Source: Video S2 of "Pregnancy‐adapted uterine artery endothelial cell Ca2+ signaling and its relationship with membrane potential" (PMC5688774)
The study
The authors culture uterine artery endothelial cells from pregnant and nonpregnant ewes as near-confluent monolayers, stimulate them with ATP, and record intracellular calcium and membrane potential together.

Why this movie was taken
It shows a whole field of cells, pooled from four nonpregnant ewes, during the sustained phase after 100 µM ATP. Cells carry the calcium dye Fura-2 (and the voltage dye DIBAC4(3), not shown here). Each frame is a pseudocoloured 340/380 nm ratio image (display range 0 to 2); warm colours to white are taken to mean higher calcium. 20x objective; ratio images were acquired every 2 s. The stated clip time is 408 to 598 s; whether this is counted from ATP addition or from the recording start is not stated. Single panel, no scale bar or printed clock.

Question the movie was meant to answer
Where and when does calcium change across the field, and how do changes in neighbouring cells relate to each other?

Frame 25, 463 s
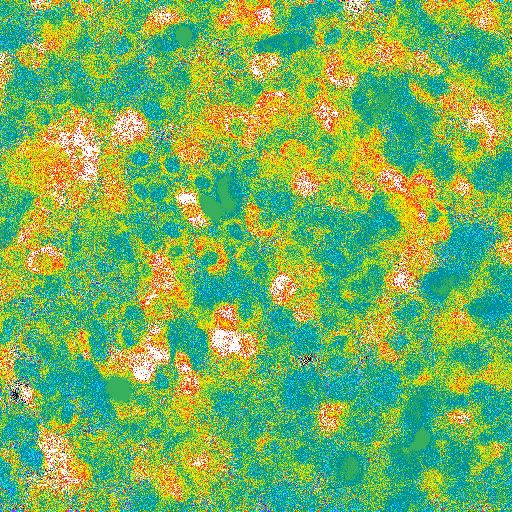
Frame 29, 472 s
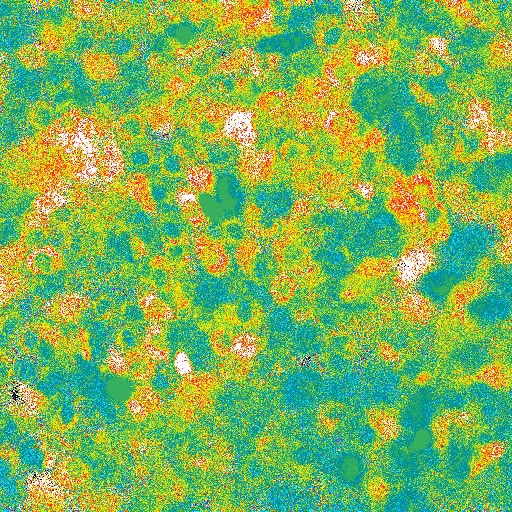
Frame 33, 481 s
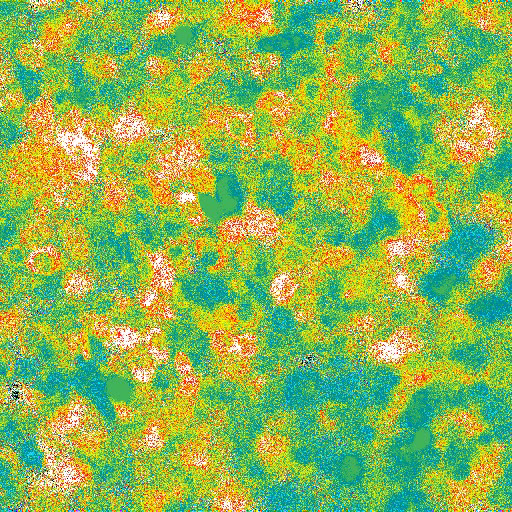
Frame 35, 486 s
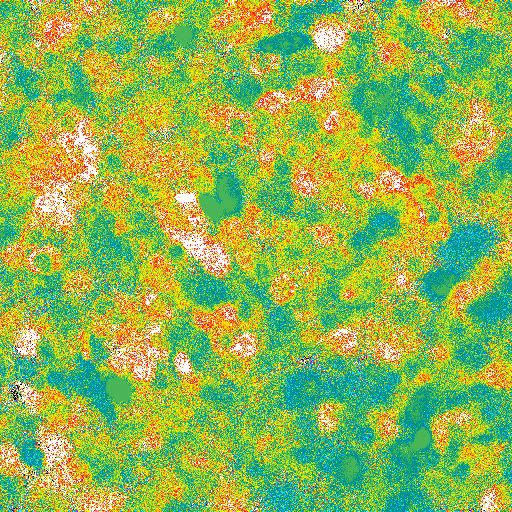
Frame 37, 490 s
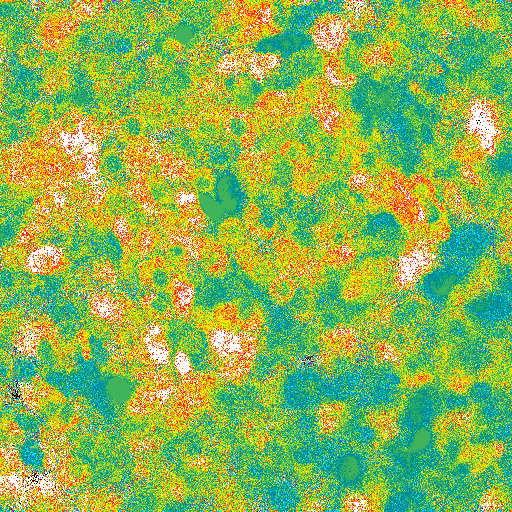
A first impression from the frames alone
A shared slow rise and fall of baseline, lasting about 100 s, underlies the independent fast bursts. Seen: cells quiet at 408-445 s rise at scattered places from about 450 s, the high-ratio area peaks near 500 s, and most cells settle from about 545 s. Established cells keep bursting before, during and after. Inference: cells weakly coupled in their fast IP3-driven bursts share a much slower variable, such as bath ATP or its breakdown products, calcium entry, or membrane potential. The joint calcium and voltage recording could test the last directly. A field-wide modulation late in the sustained phase, without a travelling front, is not explained by the background.

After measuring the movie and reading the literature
Calcium surge is mostly cells joining in
A roughly 100-second rise and fall of calcium across one cell sheet is real and already plotted in the paper; it comes with many previously silent spots starting to burst at about the same time, while part of the apparent rise in resting level is a shift shared by the whole processed image.

What could not be tested comes first: there is no raw 340/380 data, voltage trace or ATP-free recording for this field, so the cause of the event is open. All counts are image blocks, not cells, from one field and one event.

Uterine artery endothelial cells given ATP show a calcium peak and then repeated bursts. The first reader saw, in the nonpregnant field, a slow shared baseline rising and falling for about 100 s beneath independent bursts.

The swelling is real. The field is steady to 444 s, peaks at 498 s and decays, well beyond circular-shift surrogates. Half of the clear block onsets fall between 453 and 471 s, with no directed front (R2 0.05); the same fit finds the wave in the pregnant-cell movie (R2 0.58).

Bursting itself changes. With equal windows and corrected signals, 613 of 1024 blocks silent before the event burst during it, 13 do the reverse, and chance gives at most 270. The rate rises about fourfold. So the bursts are not a constant layer above a moving floor.

The floor is only partly trustworthy. Four of five flat low-noise patches, far apart, follow one identical stepped trace through the event; the fifth is close but different. Eight of nine do so in the other movie. A shift shared by distant spots points to image processing, though its source is a guess. Subtracting it leaves the field event intact (range 1.26, null maximum 0.56) but cuts the floor rise from 0.98 to 0.59 in recruited blocks and from 0.66 to 0.27 in established bursters, or to nothing clear with full subtraction.

This also counts against me: 88% of recruited and 67% of established blocks still rise after the usual correction. Some of that may be real slow elevation, neighbour light, or bursts fused by 4.5 s sampling. Never-bursting blocks looked flat, but most overlapped the flat patches; the clean 18 split 10 to 8 and decide nothing.

I favour near-simultaneous recruitment plus an image offset, at about 60%. Membrane potential is an unlikely driver on the authors' account, although nonpregnant dishes with more calcium show a larger voltage change (Fig 7).

The paper plots this event, boxed as 'Burst' in Fig 5, as an asynchronous composite of scattered groups. Averaging of scattered cells into a smooth field response is known in intact endothelium (PMC4836367). What remains is the measured gathering of onsets in one field, and a caution that both movies need common-offset correction.

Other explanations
1. A true slow calcium elevation shared by active cells beneath their bursts (the reader's view, limited to active cells). For: corrected floor up in 88% of 685 recruited and 67% of 64 established blocks. Against: in established bursters, the cleanest test, it is +0.27 or indistinguishable from zero at slope 1.0; only 10 of 18 clean never-bursting blocks rise. About 25%; a rise in every cell is less likely, about 10% within that.
2. A slow drive that only raises burst probability (receptor state, bath ATP or products, IP3 spread, calcium entry). This is a possible cause of the best explanation, not an alternative to it; no test available.
3. Entirely display artefact. Against: corrected range about twice the null maximum; offset and field have different time courses; blocks switch from flat to bursting. About 5%.
4. Out-of-focus light from neighbours. Burst-triggered signal falls from 3.16 to 1.04 at one block and 0.13 at two, so it can raise floors next to bursting cells: floor rise correlates with immediate neighbours at r 0.65, and 0.73 in never-bursting blocks. It may account for some residual floor; it cannot give identical values in distant patches.
5. Membrane potential. The paper reports no Vm periodicity tied to bursts, but its NP-UAEC show a strong dish-level link between sustained calcium AUC and 30-min Vm change (Fig 7B, R2 0.65), read by the authors as calcium driving Vm. This field's Vm is not shown. About 5% as driver.
6. Chance coincidence: rejected.

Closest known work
Nearest: PMC5688774 (source, opened). Same event, plotted and described as an asynchronous composite burst. Left as new: only the numbers on recruitment and onset spread, and the common offset.
PMC4836367 (opened, passages): intact artery endothelium with ACh; scattered single-cell signals average to a monophasic field rise. Differs in agonist, tissue and in being the initial response.
PMC4873241 (opened, passages): HUVEC with histamine; unsynchronised oscillations in networks, not monolayers. No slow field episode in the passages read.
PMC6409003 (opened, one passage): corneal endothelium after wounding, ATP persistence.
PMC7322130 (opened, passages): background subtraction can distort fura-2 ratios; not this time-varying offset.
Yi et al. 2010/2011, cited by the source, were not found in the open search and not read.

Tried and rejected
Chance alignment: rejected by circular shifts. Recruitment as a product of window length or of the offset: rejected with equal windows, two peak thresholds and three corrections (508-636 new blocks, null maximum 249-279). Lateral drift: <=0.1 px. Travelling front: R2 0.05, whereas the same fit finds the wave in S1. Pure artefact: rejected. My first claim that never-bursting blocks show no floor rise is withdrawn: 30 of 48 blocks overlapped the flat patches used for correction, and the clean 18 are inconclusive.

